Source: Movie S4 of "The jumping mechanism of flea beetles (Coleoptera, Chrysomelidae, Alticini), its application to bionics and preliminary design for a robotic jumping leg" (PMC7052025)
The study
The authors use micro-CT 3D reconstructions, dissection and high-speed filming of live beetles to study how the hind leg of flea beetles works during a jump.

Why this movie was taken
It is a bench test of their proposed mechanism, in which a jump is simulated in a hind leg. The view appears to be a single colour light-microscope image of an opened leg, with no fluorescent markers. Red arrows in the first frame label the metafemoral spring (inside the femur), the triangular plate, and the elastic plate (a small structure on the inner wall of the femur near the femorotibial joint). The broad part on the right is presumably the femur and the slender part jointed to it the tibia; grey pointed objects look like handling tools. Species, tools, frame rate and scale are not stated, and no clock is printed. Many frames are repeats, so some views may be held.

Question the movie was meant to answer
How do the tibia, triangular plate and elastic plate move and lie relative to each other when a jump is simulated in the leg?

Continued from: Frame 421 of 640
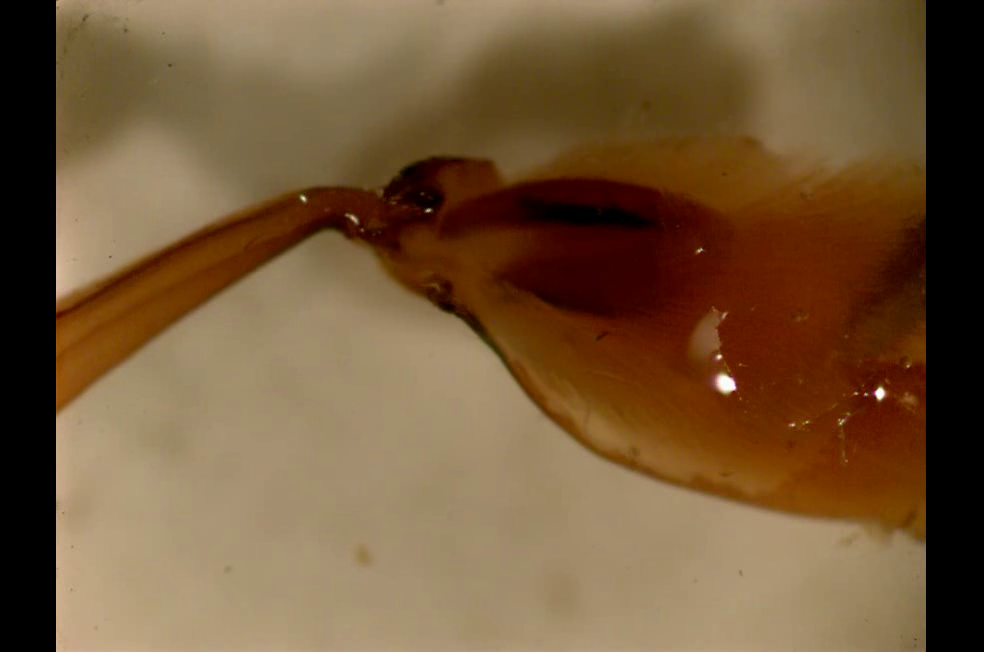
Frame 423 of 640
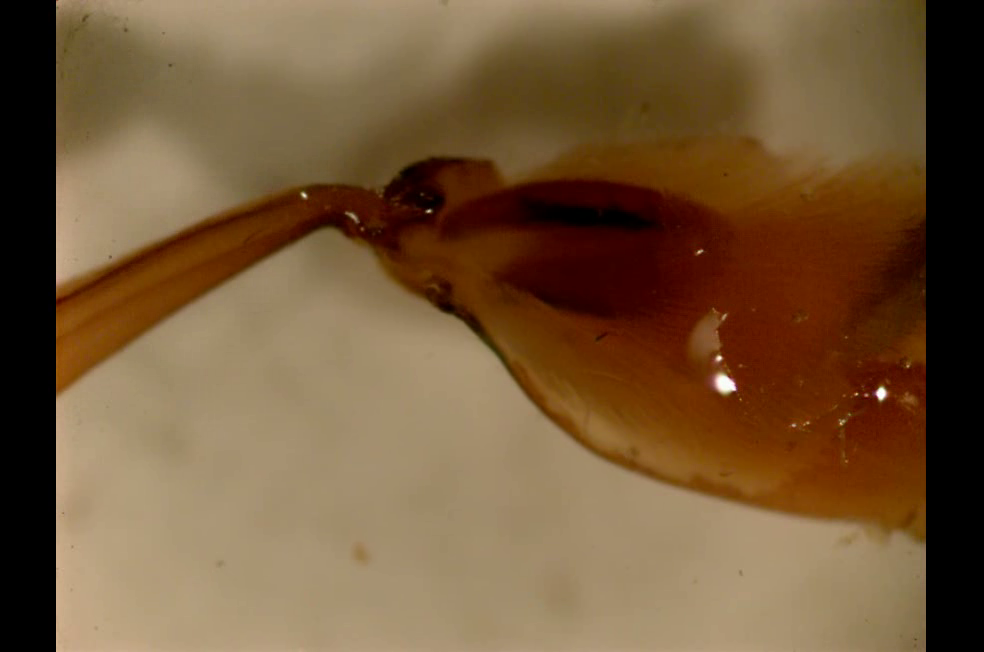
The tibia extends by roughly another 3 degrees, to almost 150 degrees with the femur, so the hinge still yields. The shaft covers in two frames clearly more angle than over the whole last interval. That weakens my suggestion that membrane or flexor tendon was tightening there: the near-stall more likely reflected an uneven pull. The step alone is not evidence of recoil, since the leg has been moving in steps and the tool is out of view.

The shaft rises clearly while the curved neck shifts only slightly beside the joint, as expected for rotation about a pivot close to the tibial base. The pale tissue between neck and femoral rim shows no resolvable extra stretch, and the elastic plate stays with the femur. The metafemoral spring keeps its curve. Any distal travel of the triangular plate would be very small over this angle.

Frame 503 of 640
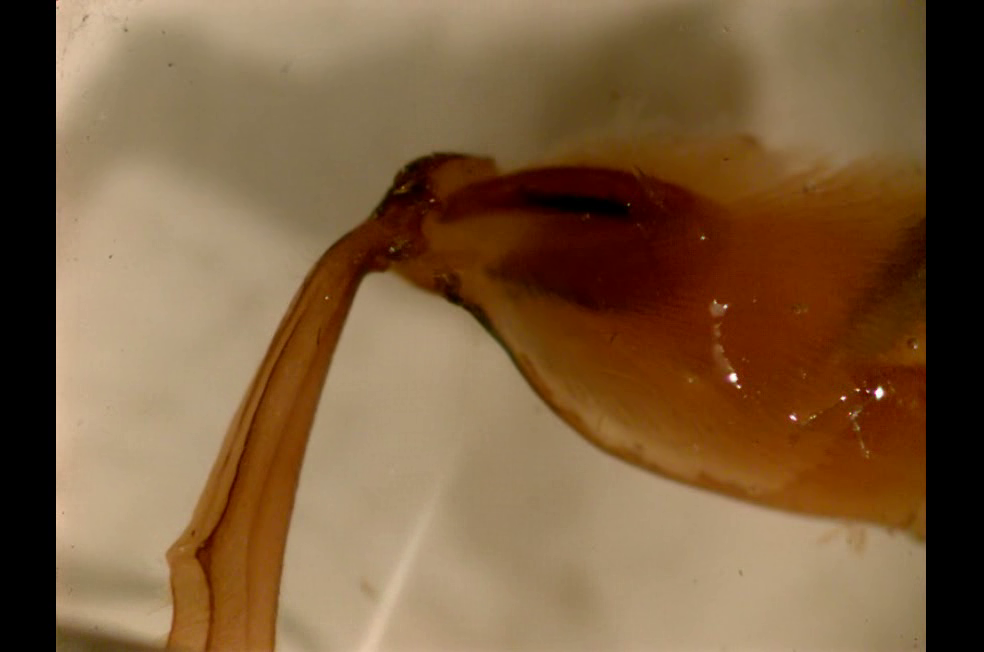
The hinge reaches its widest opening so far, then reverses, and the tibia folds back as if being re-cocked. It extends about 8 degrees more, to perhaps 155 degrees with the femur, and holds there before folding about 55 degrees, to near 100 degrees. The hold could be resistance near the extension limit or an operator's pause. The tool comes back into view as flexion starts and crosses the shaft near its tooth, so it is probably driving the fold. Flexion is quickest early, then steadier, with no catch or snap.

At the widest opening the band taken for the triangular plate lies furthest toward the joint, along the inner side of the elastic plate. As the tibia folds, its neck rolls inward and shortens the pale tissue toward the rim, and the band starts back into the femur while the elastic plate stays put. The two therefore slide relative to each other in this projection; contact remains unresolved.

The metafemoral spring follows the same cycle. It moves as a whole deeper into the femur and away from the extensor edge as the joint opens, then returns as it closes, with its curve largely kept. The tibia probably carries it through the extensor attachment, so this is coupling between tibia and spring, not evidence of loading.

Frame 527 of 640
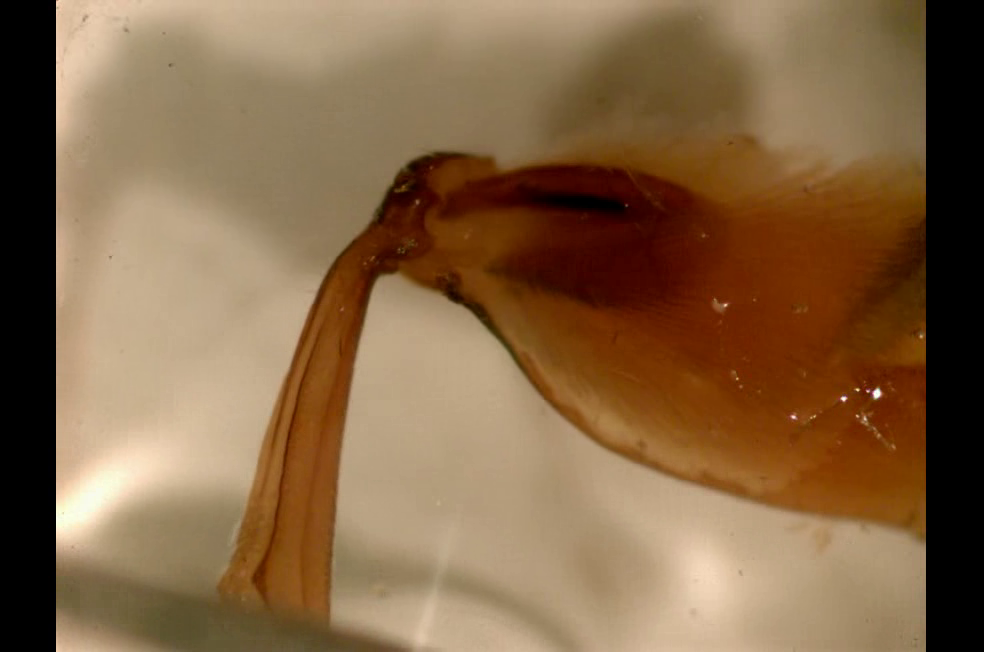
The tibia keeps folding toward the cocked posture, turning roughly another 8 degrees to stand almost at right angles to the femur. The rotation is slow and nearly even, so the joint gives no sign of a catch, or of the abrupt change in resistance expected if the plates locked together. The tool now lies broadly across the shaft just beyond its tooth and advances with it, so it is probably still imposing the flexion.

At the joint, the tibial base rolls slightly inward, and its rounded inner edge stands out more clearly against the pale tissue inside the femur. This is where the linked triangular plate should be pushed or drawn proximally past the elastic plate, but I cannot separate its outline from that tissue or see contact.

The metafemoral spring shifts barely, its curve unchanged. Without extensor contraction, flexion alone still does not visibly load it.

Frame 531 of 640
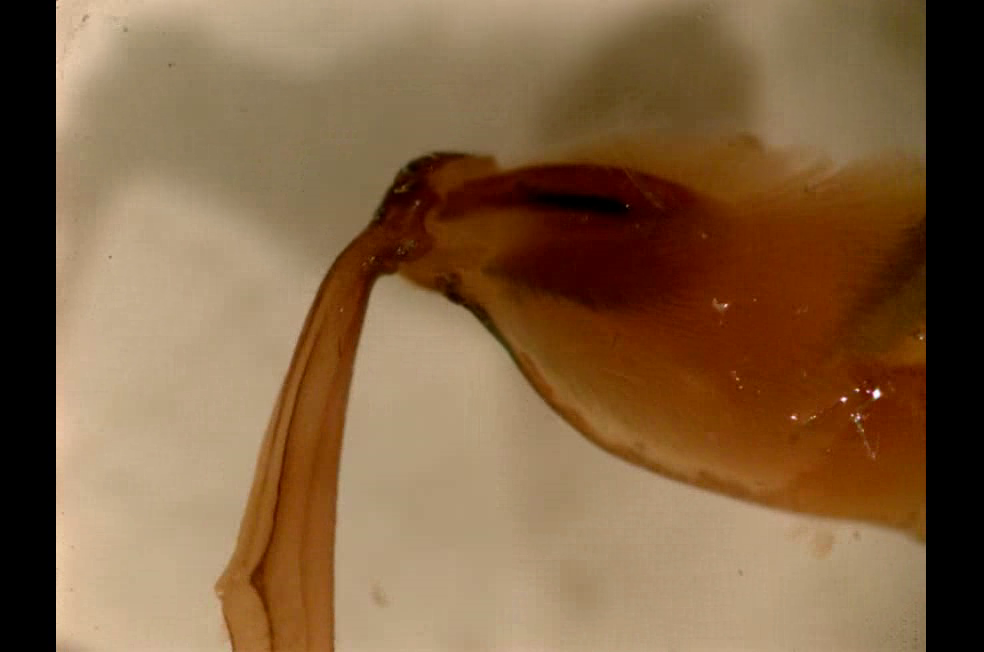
The tibia rests nearly at right angles to the femur once the tool has left the visible shaft, so this joint is probably carrying little stored strain. As the tool withdraws, the shaft first swings about 3 degrees toward extension, then settles back to almost its previous angle. A leg loaded through its extensor spring would be expected to kick open on release. If the tool is not still holding the tibia out of view, the absence of a kick fits a relaxed, unlatched hinge.

The small swing out was probably a drag by the departing tool. Stretched membrane or tendon may have drawn the shaft back, but friction or gravity could do the same. The shaft also blurs while the femur stays sharp, so it may have been moving or lifted slightly.

The presumed elastic plate and metafemoral spring show no clear change. So small a rotation would barely move the triangular plate, whose edge is still untraceable.

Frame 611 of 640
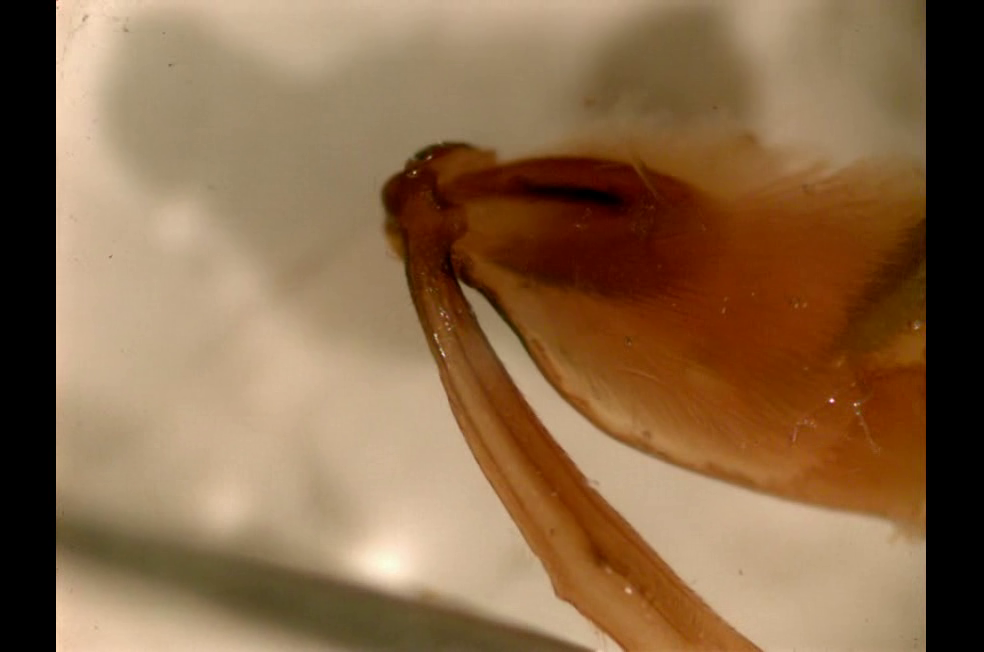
The tool returns and folds the tibia back toward the cocked posture. The tibia first drifts about 5 degrees toward flexion while the tool reappears only at the edge of view, so the posture near a right angle was not strictly fixed; the tool may already have been nudging the far shaft. It then folds on to a clearly acute angle, about 45 degrees in all. The tool presses from the extensor side and advances with the shaft, so the fold is probably driven, with no snap or visible catch. The last part slows, and the femur is nudged and slightly tilted, which could mean the flexed joint is resisting more or simply that the tool is pushing the whole leg.

As the shaft folds, the tibial neck curves round the flexor-side rim, and the rounded tibial base bulges beyond the femur's end. The neck now covers most of the elastic plate. The triangular plate should have moved proximally past it, but in this folded, tilted view its outline is lost, so engagement remains unproven.

The metafemoral spring moves with the femur and keeps its curve. Streaks behind it are probably extensor muscle fibres, but they show no visible shortening, so cocking the joint is not evidence of spring loading.

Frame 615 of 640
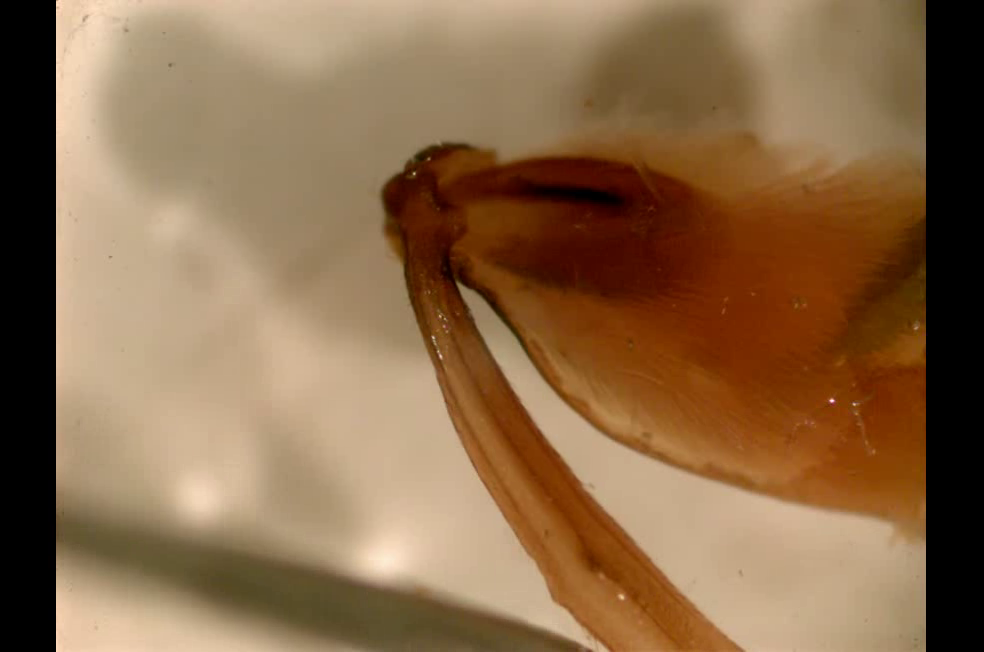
The joint stops folding and the tibia gives back perhaps 1 to 2 degrees toward extension, so the acute posture is not being held rigidly. The far shaft drifts slightly away from the femur while the femur stays put, which makes this a small rotation at the hinge rather than a nudge of the whole leg. The tool still lies along the extensor side and barely moves. It may have eased its push slightly, letting compressed tissue or joint membrane push the shaft back, but a small shift of the operator's hand would look the same.

The return is too small and gradual to be the release of a loaded catapult, and it does not test for a latch, since the tool may still be blocking extension. The tibial neck still covers most of the presumed elastic plate, the triangular plate remains hidden, and the metafemoral spring and probable extensor fibres show no change.

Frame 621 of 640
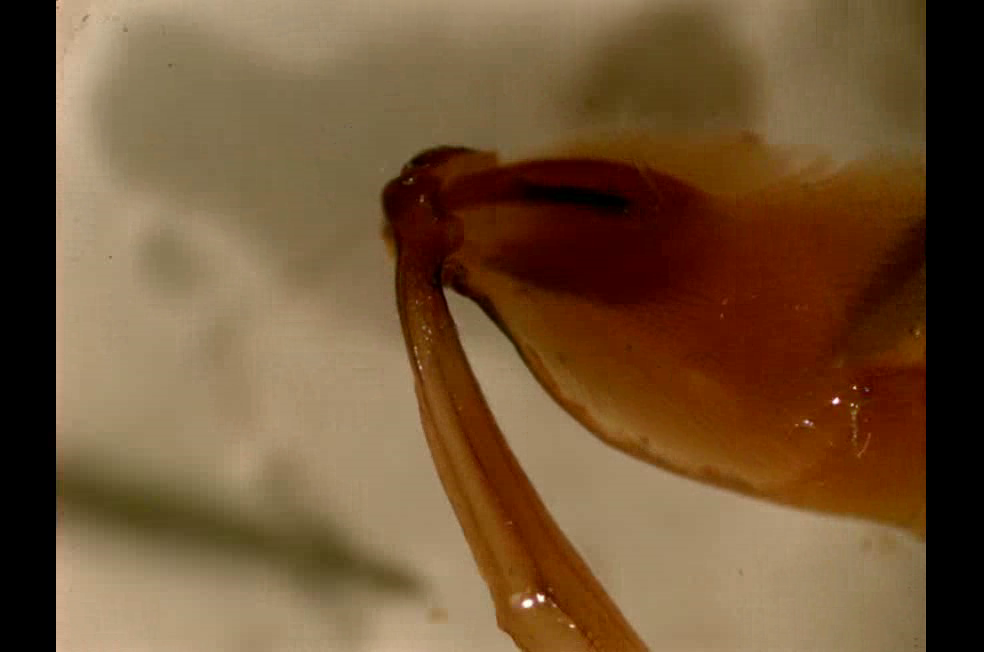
The hinge gives back about 7 to 9 degrees toward extension as the tool withdraws, and the tibia then settles at a still acute angle. Most of the turn comes early, while the tool pulls away; afterwards the shaft barely moves, even once the tool's visible tip lies clear of it. A little elastic return from membrane or tendon could explain this, as could drag from the departing tool.

The tibia does not kick open once it appears free, so nothing here shows a loaded spring being released. Staying flexed does not prove a latch either, because the same joint also rested near a right angle; friction could hold a relaxed hinge at both positions.

The turning tibial base uncovers a little more of the flexor-side rim near the presumed elastic plate, but the triangular plate's edge remains hidden. The metafemoral spring keeps its curve; the femur's darkening is a lighting change, not muscle activity.

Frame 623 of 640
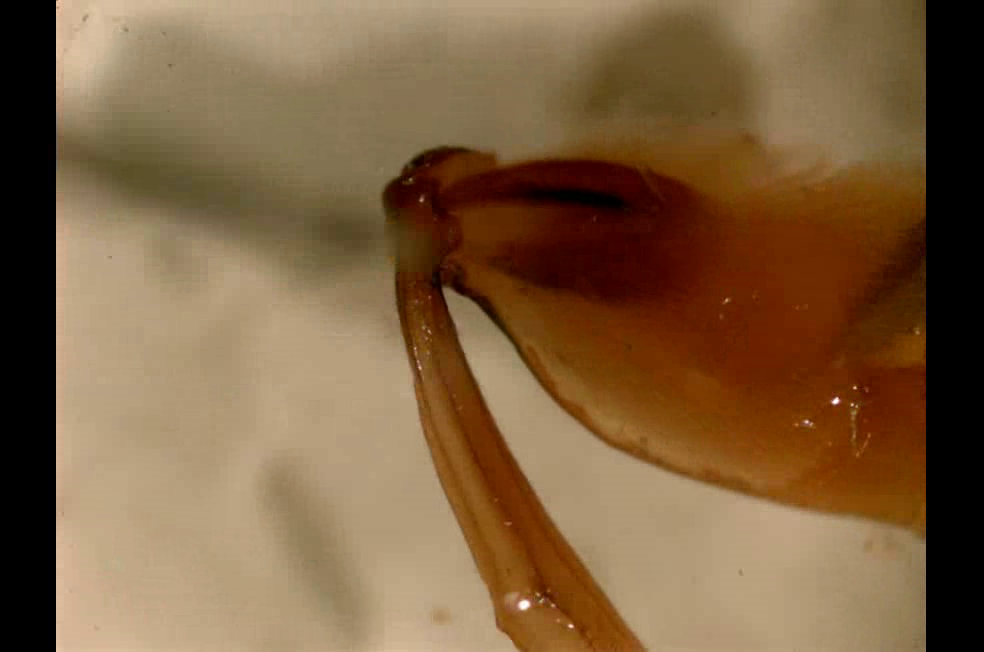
The tibia stays flexed at the same acute angle while the tool moves up from beside the shaft to the joint, so the hinge now holds this posture with nothing visibly pressing on the shaft. That weakens the idea of strong elastic return from membrane or tendon: any such recoil seems to have been spent in the last interval. Friction in a relaxed hinge explains the hold as well as a latch would, and the leg has not been challenged in a way that separates them.

The tool's blurred tip now overlaps the tibial base, close to where the triangular plate links to the tibia. It is out of focus, probably above the leg, and the tibial base does not shift beneath it, so contact is not shown. The operator may be about to push or release the joint directly.

The presumed elastic plate and metafemoral spring keep their places, and the femur's brightening is the lighting recovering.

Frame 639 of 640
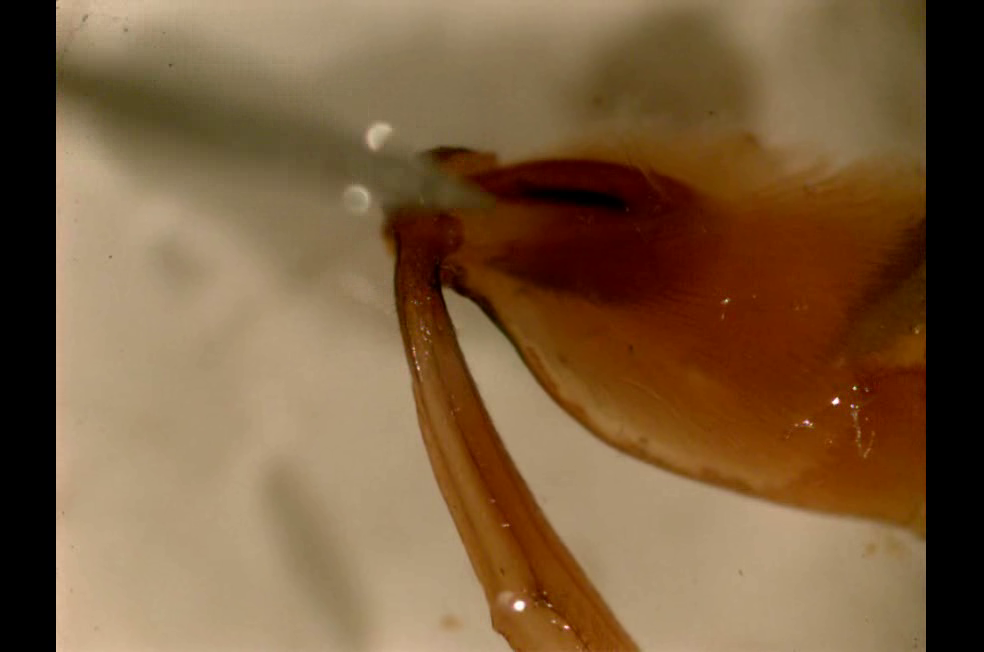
The hinge keeps its acute, partly cocked posture as the movie ends; the far shaft drifts toward extension by less than a degree, too little to read as recoil. The tool leaves the tibial base, passes beyond the extensor edge of the femur, then comes back to overlie the joint where the metafemoral spring meets the tibia. With the tibia still flexed through all of this, friction in a relaxed hinge remains as good an explanation as a latch.

The final placement suggests the operator is pointing to the spring's distal end, or about to push or pull there, which would stand in for the extensor muscle's pull. The spring does not shift or bend and the tibia does not kick, so no such load is visible.

The movie therefore shows a freely reversible hinge in which the elastic plate stays on the femur while the triangular plate, and at wide opening the spring, move with the tibia. Contact or catching between the two plates, and storage of jump energy, remain unresolved in these views.

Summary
In flea beetles generally, the hind leg works as a catapult: the extensor muscle pulls on the tibia through the stiff metafemoral spring while the flexor, pulling through the triangular plate, holds the tibia folded. Co-contraction of the two muscles, with leverage favouring the weaker flexor, prevents early extension, and resilin has been found in the ligament joining extensor to tibia (PMC9500066). Here an opened leg is probably moved by a tool rather than its own muscle.

Frames 1–111 are one labelled still. It matches the moment near frames 157–161, so it is not the start of the test. The running footage opens at 113 with the tibia deeply flexed. It extends to near a right angle by about 207, flexes from just before 213 to about 247, then extends to about 120 degrees at 355 and about 155 degrees around 437–455. It folds back to near a right angle by 527–531 and to an acute posture by 611. After a slight return by 621, it stays flexed to the end. No swing shows a snap.

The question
Largely answered for position and movement, not for contact. The elastic plate stays on the femoral rim. The tibial base or neck covers it in flexion (235, 611) and exposes it in extension (213, 275, 355–423).

The triangular plate lies just proximal to the elastic plate at partial flexion, without overlapping it (outlines; matching view at 157–161). As the tibia extends, the triangular plate moves with it: by roughly a quarter of the plate's length from 155 to 207. From 301 to 441 a band that is probably the same plate moves by about a third of that length, coming to lie along the inner side of the elastic plate. It starts back as the tibia folds (441–513). The plates thus slide relative to each other in projection, as in the authors' model. In the most flexed views the triangular plate's outline is lost, and contact, catching and energy release are not shown.

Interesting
First, the tibia shows no kick when no tool visibly holds it, near a right angle (531) or at an acute angle (623). Near the right angle it then drifts about 5 degrees into flexion (531–557), perhaps nudged by the returning tool. Friction in a relaxed hinge probably explains the holding; a latch alone would not readily hold both postures. Confidence is moderate. Measuring torque against angle, before and after cutting the elastic plate, would test it.

Second, the metafemoral spring keeps its curve but is displaced as a body at wide extension, deeper into the femur and away from the extensor edge (355–441), and returns on folding (by 503). The tibia probably carries it through the extensor attachment. I am fairly sure of the displacement, less of the cause, because the opened femur could also deform. Cutting the extensor ligament and repeating the swing would test this; pulling the apodeme with the tibia blocked would show whether it strains.

Third, the tibia gives back 7–9 degrees as the tool withdraws (615–621), then stops. This could be weak recoil of membrane or tendon, or drag from the tool; confidence is low. Repeated clean releases from several angles, with the flexor tendon or membrane cut, would separate them.

